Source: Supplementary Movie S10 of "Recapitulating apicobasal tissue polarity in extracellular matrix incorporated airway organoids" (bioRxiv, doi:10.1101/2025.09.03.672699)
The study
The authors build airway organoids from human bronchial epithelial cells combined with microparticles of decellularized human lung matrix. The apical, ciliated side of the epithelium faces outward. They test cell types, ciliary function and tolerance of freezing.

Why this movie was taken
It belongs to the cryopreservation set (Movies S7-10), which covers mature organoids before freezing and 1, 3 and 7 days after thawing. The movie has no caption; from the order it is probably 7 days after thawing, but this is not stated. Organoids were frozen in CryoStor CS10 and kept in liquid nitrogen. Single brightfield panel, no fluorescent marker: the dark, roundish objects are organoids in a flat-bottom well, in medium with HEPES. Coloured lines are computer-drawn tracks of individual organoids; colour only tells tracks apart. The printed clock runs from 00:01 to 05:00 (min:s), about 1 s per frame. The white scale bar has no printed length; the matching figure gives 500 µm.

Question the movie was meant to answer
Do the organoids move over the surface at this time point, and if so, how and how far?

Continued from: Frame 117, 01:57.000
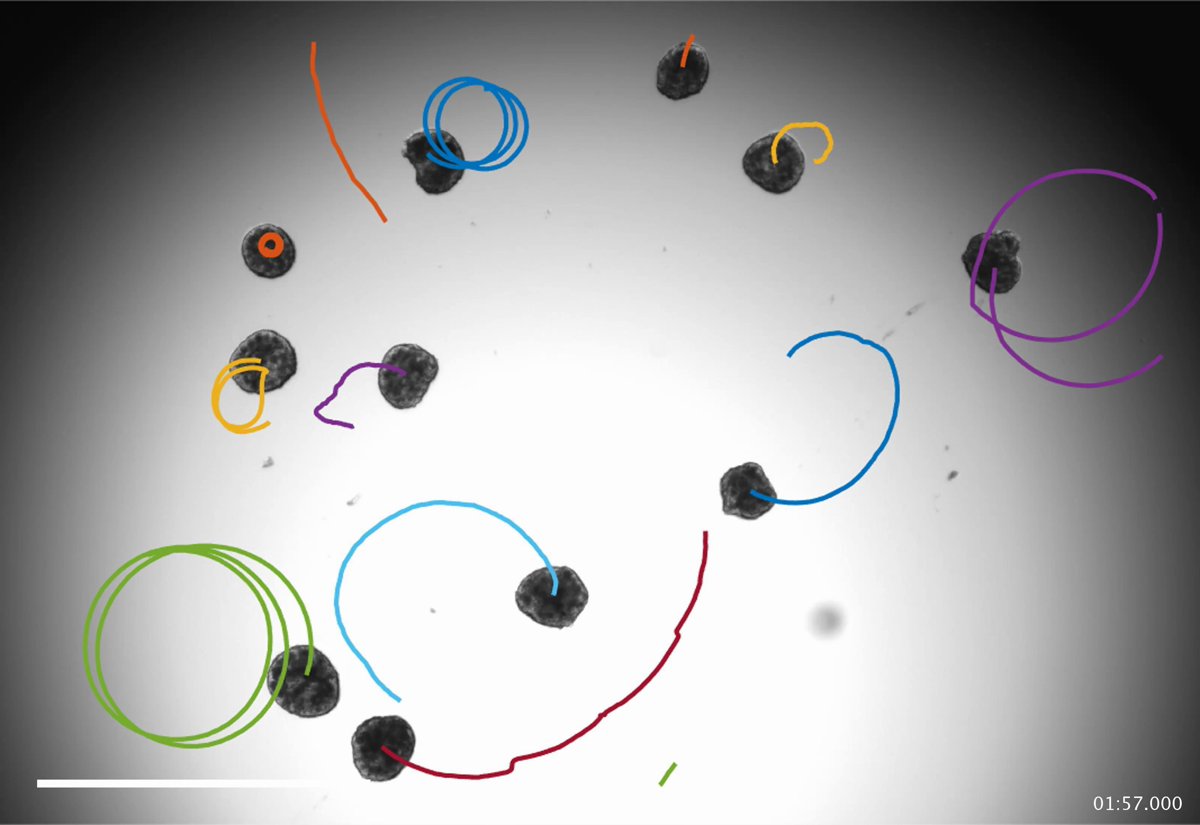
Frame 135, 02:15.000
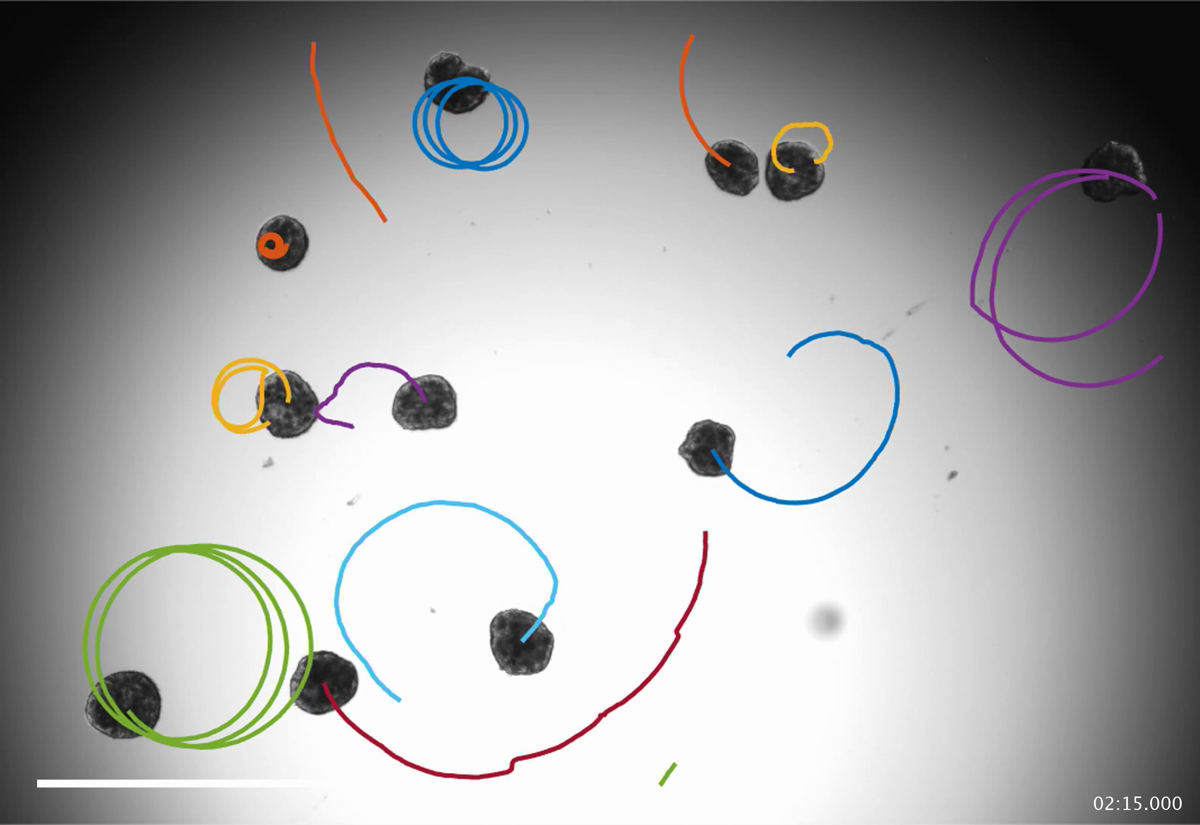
The organoids pass close to one another without losing their drive, although the weaker swimmer feels the encounter. The largest organoid and the one from the lower edge slip past each other less than half a body width apart. The largest keeps nearly constant speed, while the other, slowed on the approach, surges to about 8 µm/s as they separate, then settles near 7 and bends clockwise again. Slowing before and speeding up after a pass without visible contact is what flow driven by a ciliated neighbour would do.

The organoid that entered from the upper edge keeps turning anticlockwise at a good pace, confirming that this handedness is not limited to slow swimmers. It closes on the slower anticlockwise one until only a sliver separates them, while that neighbour keeps moving along its own curve. Contact is not clear yet.

The organoid redirected on its first lap now makes a smooth, wider clockwise turn where it had turned sharply. Its former neighbour has moved off, which supports an encounter as the cause. The broad clockwise swimmer near the centre slows briefly and kinks, then resumes, probably after a passing snag on the floor, though a momentary dip in ciliary thrust is possible.

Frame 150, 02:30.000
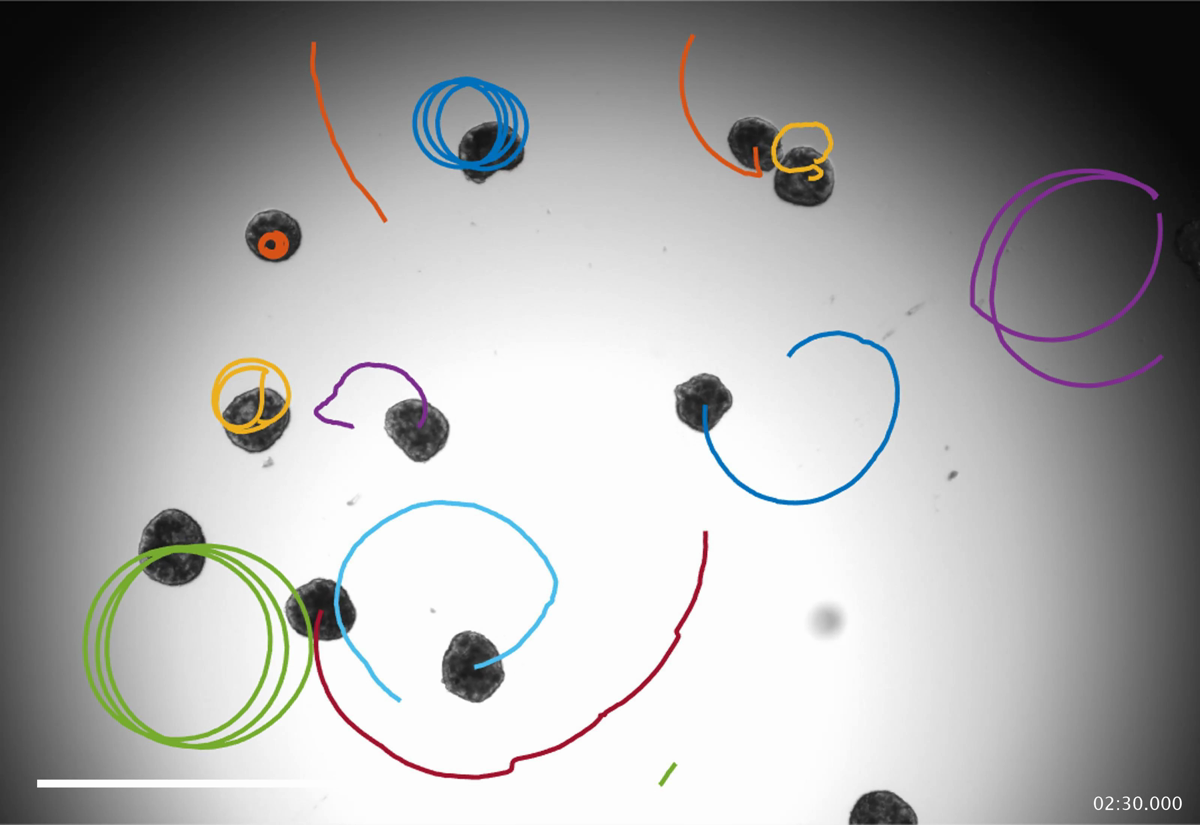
Two ciliated bodies now meet, and contact redirects both without stopping either. The organoid that entered from the upper edge closes the gap on the slower anticlockwise swimmer and presses against it. That neighbour moves ahead at more than twice its own pace, partly along its own curve, so it is probably being pushed. The incoming one then stalls for a few seconds, turns sharply anticlockwise and moves off along its partner's flank at a renewed pace, while the partner reverses in a small hook. Their surfaces slide around each other rather than locking, so any adhesion is weak so far, as might be expected if both present apical, ciliated faces. They still touch or nearly touch. Contact or very close fluid coupling redirects these two far more than earlier passes at wider gaps.

Elsewhere propulsion is largely unchanged. The largest and notched organoids keep their pace, and the recently kinked swimmer resumes a smooth clockwise arc, favouring a passing snag. The lobed organoid again slips past the field edge, while an organoid of unclear identity moves in from below.

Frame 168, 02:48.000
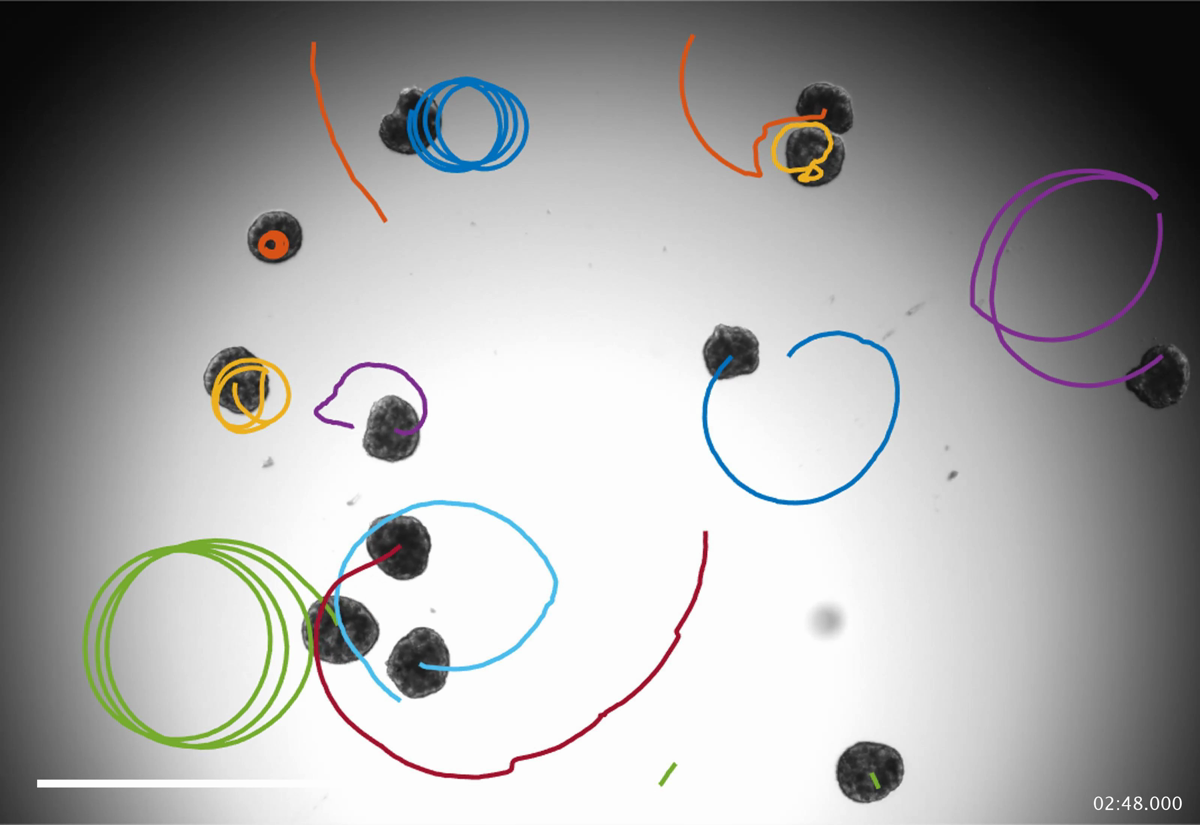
A close encounter now alters the courses of both swimmers. The largest organoid catches up with the slower one from the lower edge until only a sliver separates them. The slower one briefly speeds up to about 12 µm/s as it moves ahead, then falls back to about its usual pace. The largest keeps most of its speed but turns less tightly, so it swings wider than its earlier laps. Contact or cilia-driven flow in the gap probably pushes them apart, and propulsion continues.

The organoid from the upper edge stays against its partner and slides clockwise around it, against its own earlier turning sense, then almost stops. Their changing positions argue against a rigid bond, but facing ciliary flows or light mucus adhesion may hold them together.

The smallest organoid breaks off its steady tiny laps and slows from about 1.5 to 0.4 µm/s with no neighbour near, perhaps through floor drag or weaker net thrust. The lobed organoid returns on its clockwise course. The redirected organoid's former neighbour also bends back clockwise, nearing its start, so its turning bias persists.

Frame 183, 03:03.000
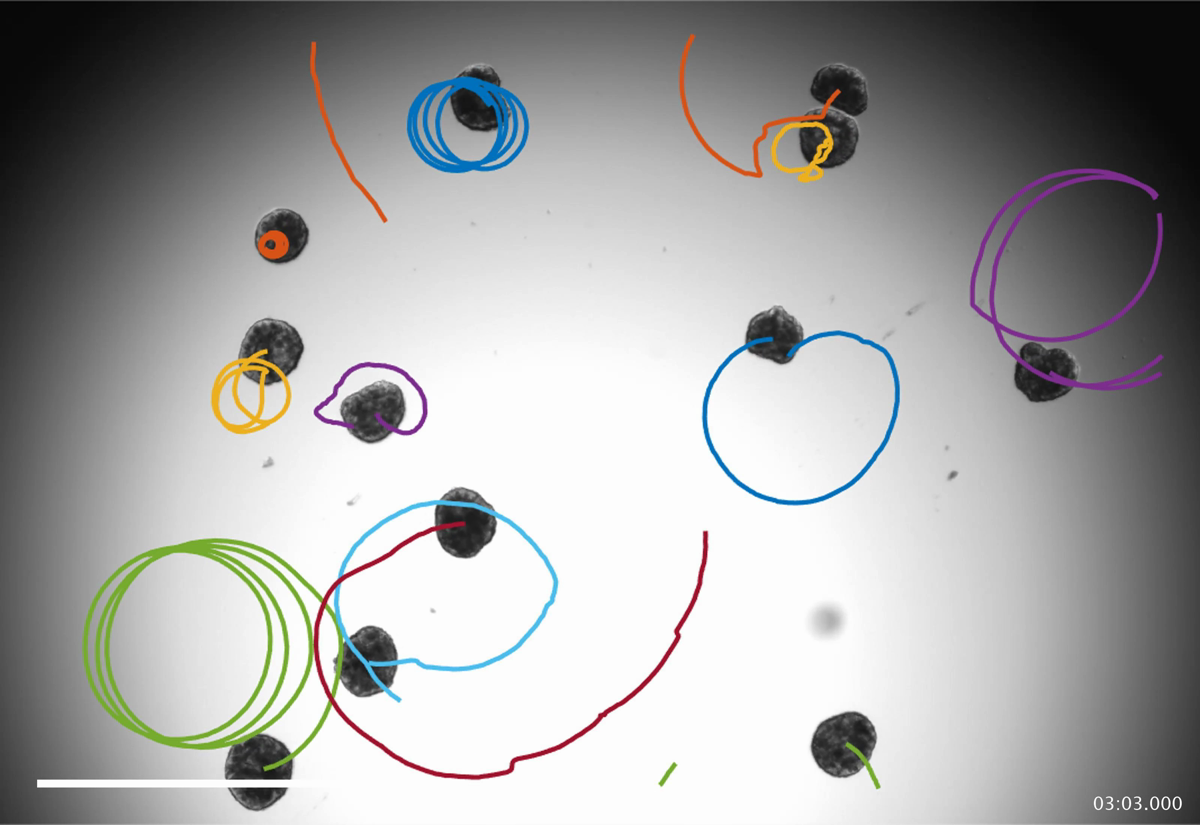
Neighbours still perturb one another briefly without stopping propulsion. As the largest organoid sweeps closely past the broad clockwise swimmer, that swimmer drops to less than half its pace for about five seconds, kinks slightly, then briefly exceeds its usual pace as the largest moves away, and crosses its own starting path. Slowing on approach and speeding up on departure fits fluid driven through the gap or brief contact, though a coincident floor snag is possible. The largest barely slows and bends clockwise again, on an orbit now displaced from its earlier laps.

The touching pair has stopped sliding around each other and drifts slowly together with nearly fixed alignment. That makes light adhesion, perhaps by mucus, more plausible, although opposed ciliary thrust could also hold them in balance.

The clockwise organoid right of centre almost closes its first loop after three minutes. Its loop is about as wide as the largest's circle, which takes about 50 s. Thrust and torque may therefore scale together: cilia layout sets curvature, while total ciliary output, against drag, sets speed.

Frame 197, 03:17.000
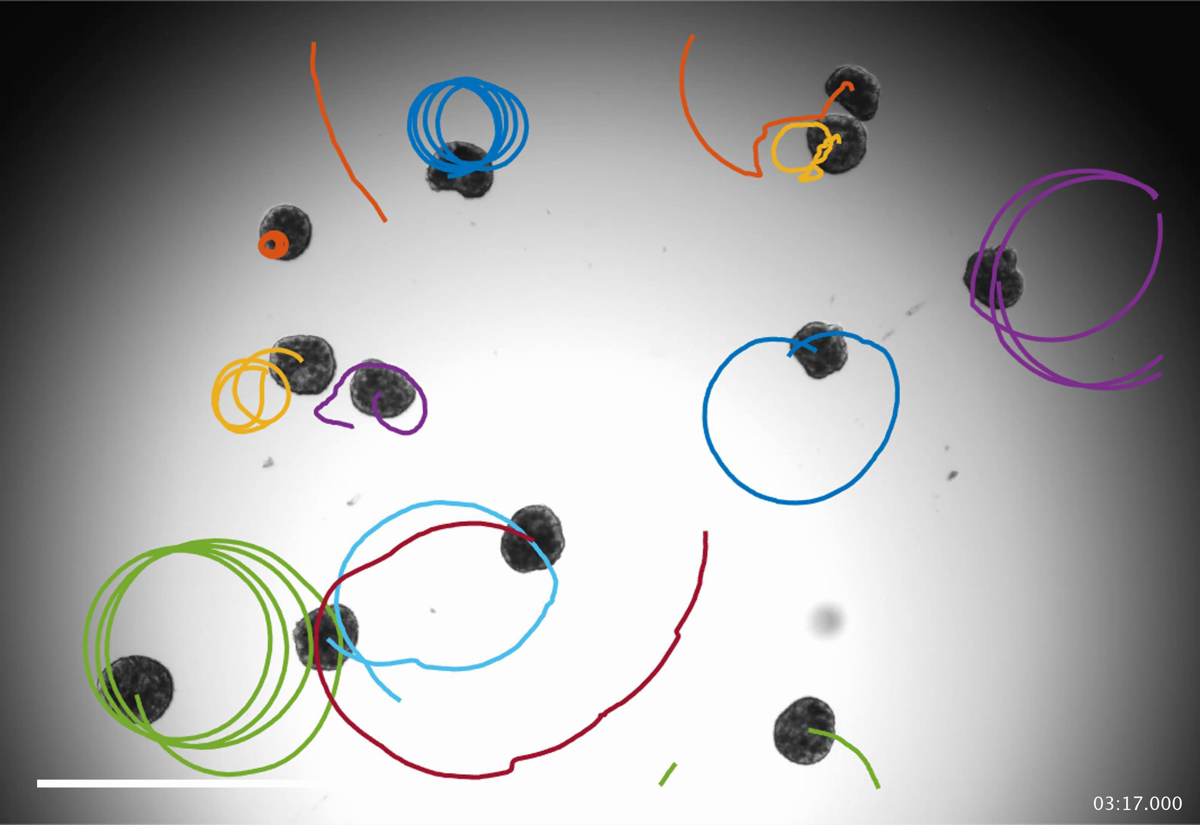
The organoids keep swimming, and most recover their usual turning soon after an encounter, so contact shifts orbits without changing the motor. The largest again bends clockwise on the displaced circle at close to its earlier pace, and the slower organoid it pushed now follows a smooth clockwise arc. The lobed organoid passes near its first-lap kink without deflection, again favouring a passing snag there.

The slow organoid right of centre crosses its starting path after a little over three minutes, so a loop can close even at low speed. It already begins to cut inside its first lap, however, so its curvature is not strictly fixed.

In the touching pair, the upper organoid turns clockwise against its partner, its long axis tilting, which argues against rigid attachment; a thin mucus link or opposed ciliary flows remain plausible.

The redirected organoid and its former neighbour converge again, to roughly a third of a body width, without visible slowing. The organoid that entered from below bends anticlockwise, perhaps another with that handedness.

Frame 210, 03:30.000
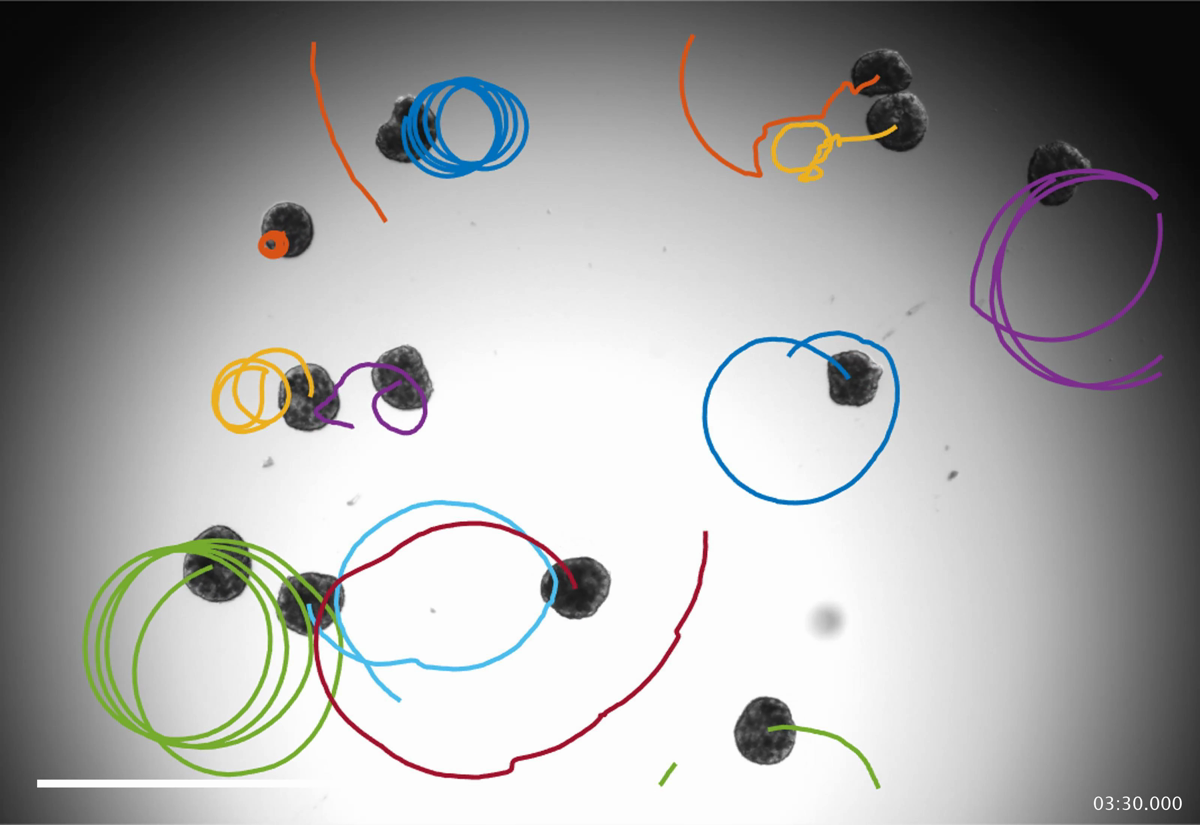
The touching pair now travels as a unit, so contact couples two bodies without stopping their propulsion. The lower partner, pinned in a small hook since they met, advances about one body width while the upper one keeps against it. It moves at about 7 µm/s, roughly four times its pace alone, so the upper partner's stronger thrust probably carries it. The lower slides forward beneath the upper, so the pair's axis swings anticlockwise, opposite to their earlier sliding. A rigid bond looks unlikely; a thin mucus link or ciliary flow in the gap could transmit the thrust.

The redirected organoid turns clockwise and its former neighbour draws away, its long axis rotating, so this near pass ends without the sharp deflection of the first.

The slow organoid right of centre now runs well inside its first lap, by over half a body width; floor drag or slightly altered ciliary torque could tighten the turn. The organoid from below bends further anticlockwise, supporting that handedness. The largest, still close to its usual pace, closes again on the broad clockwise swimmer, about half a body width apart.

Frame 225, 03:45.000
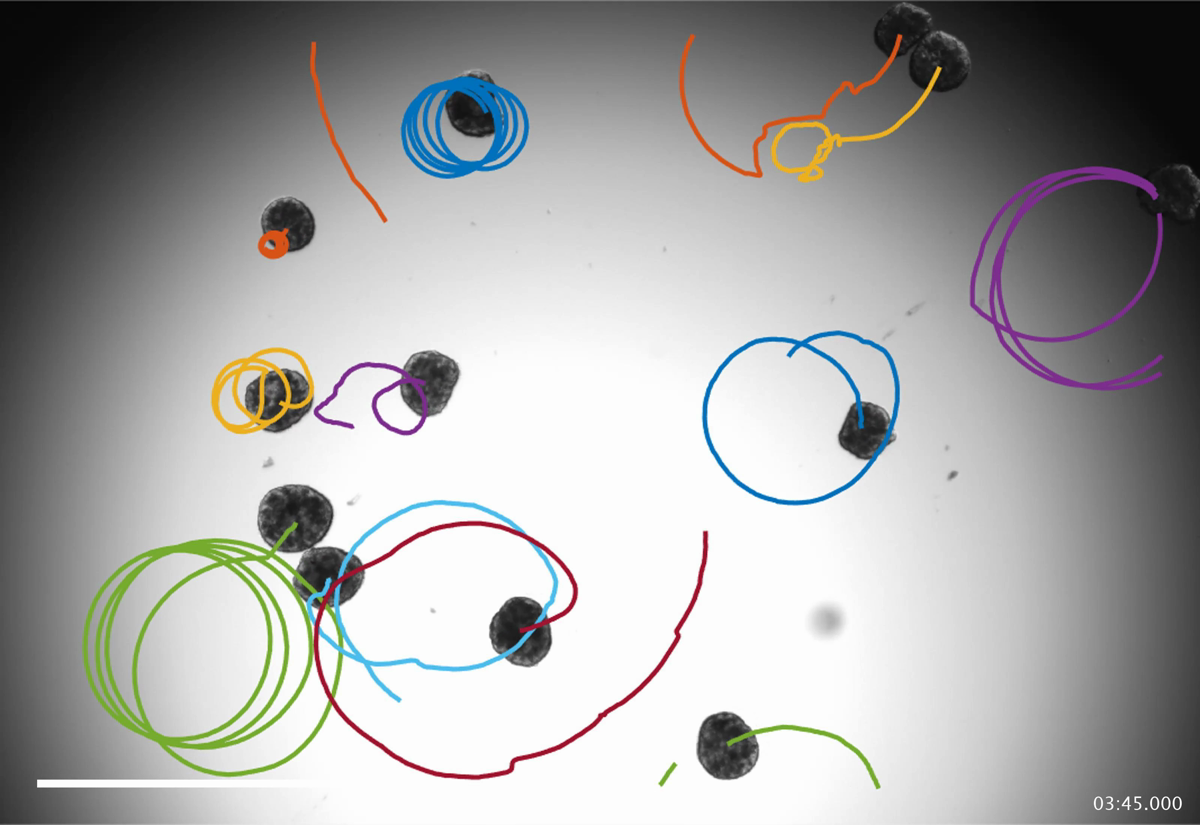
Contact now holds back even the strongest swimmer, so collision geometry can outweigh steady ciliary thrust for a while. The largest organoid meets the broad clockwise swimmer partway through this interval, falls to about a quarter of its usual pace and is steered off its clockwise circle. It slides slowly clockwise around its partner, which hooks aside but keeps moving. Their earlier pass barely slowed the largest; this more direct approach probably turns part of its thrust into pushing, and mucus or opposed ciliary flow could add resistance. Its motor need not have weakened, since it slows only on meeting its partner.

The older touching pair keeps its pace of about 6 µm/s along a shared anticlockwise arc, still pivoting, so contact can also allow sustained joint swimming.

The organoid from the lower edge turns sharply clockwise with no neighbour close. Its curvature therefore also varies without an encounter, perhaps from changing floor contact or uneven ciliary torque. The notched organoid continues its usual lap, while the lobed one reaches the field edge again.

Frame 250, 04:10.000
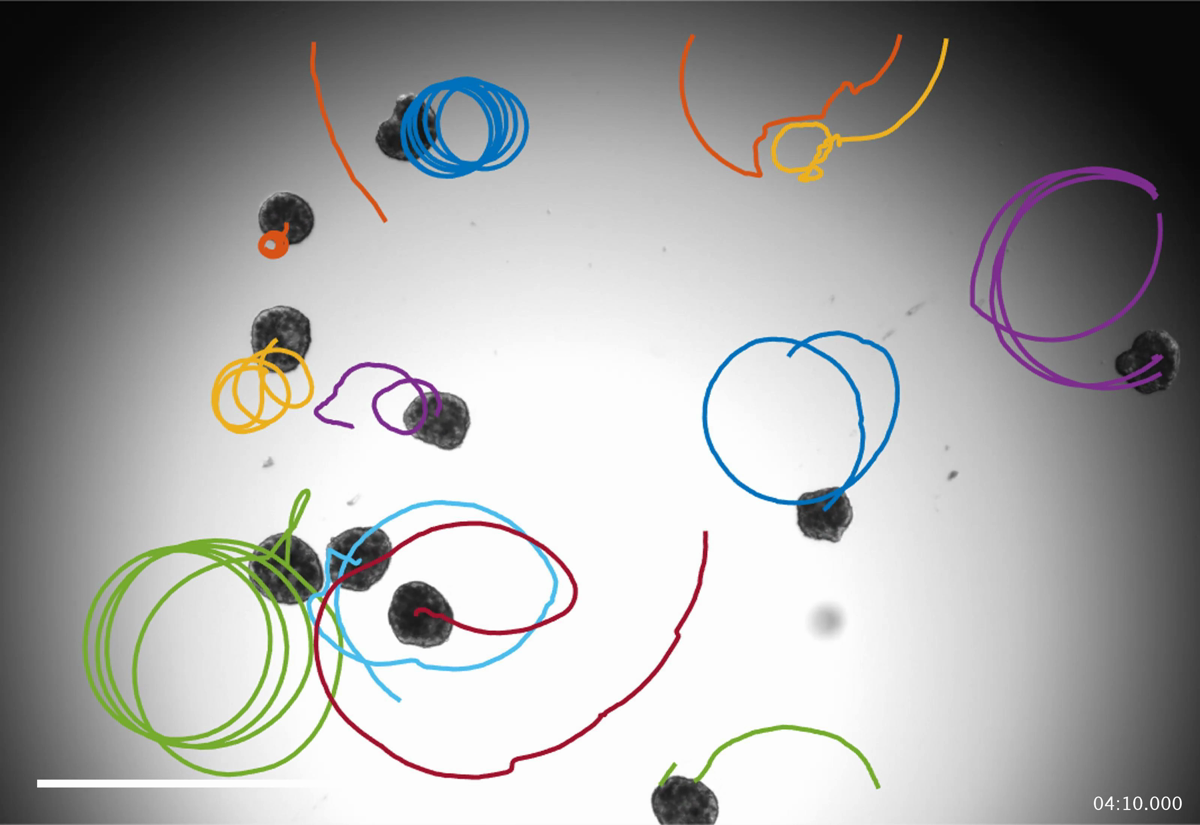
The largest organoid frees itself from the collision, and its quick recovery favours blocked thrust over a weakened motor. It creeps for about 12 s against its partner, nearly stops, then turns sharply anticlockwise, against its usual habit, and swings back down beside that partner. By the end it has regained its normal pace, with only a sliver between them. The pivot probably reflects torque from the contact and from ciliary flow in the gap; any mucus link must be weak enough to give way. The partner is shunted sideways, kinks and keeps moving.

The organoid from the lower edge almost stops, and it does so over a small speck that had stayed fixed on the floor. A snag on this debris is therefore the likeliest cause, although its neighbour's flow across a gap of about a quarter of a body width could also oppose it.

The touching pair leaves the field still together. The notched organoid completes a little over half a lap clockwise, and the lobed one returns on its clockwise course, so motility elsewhere persists unchanged.

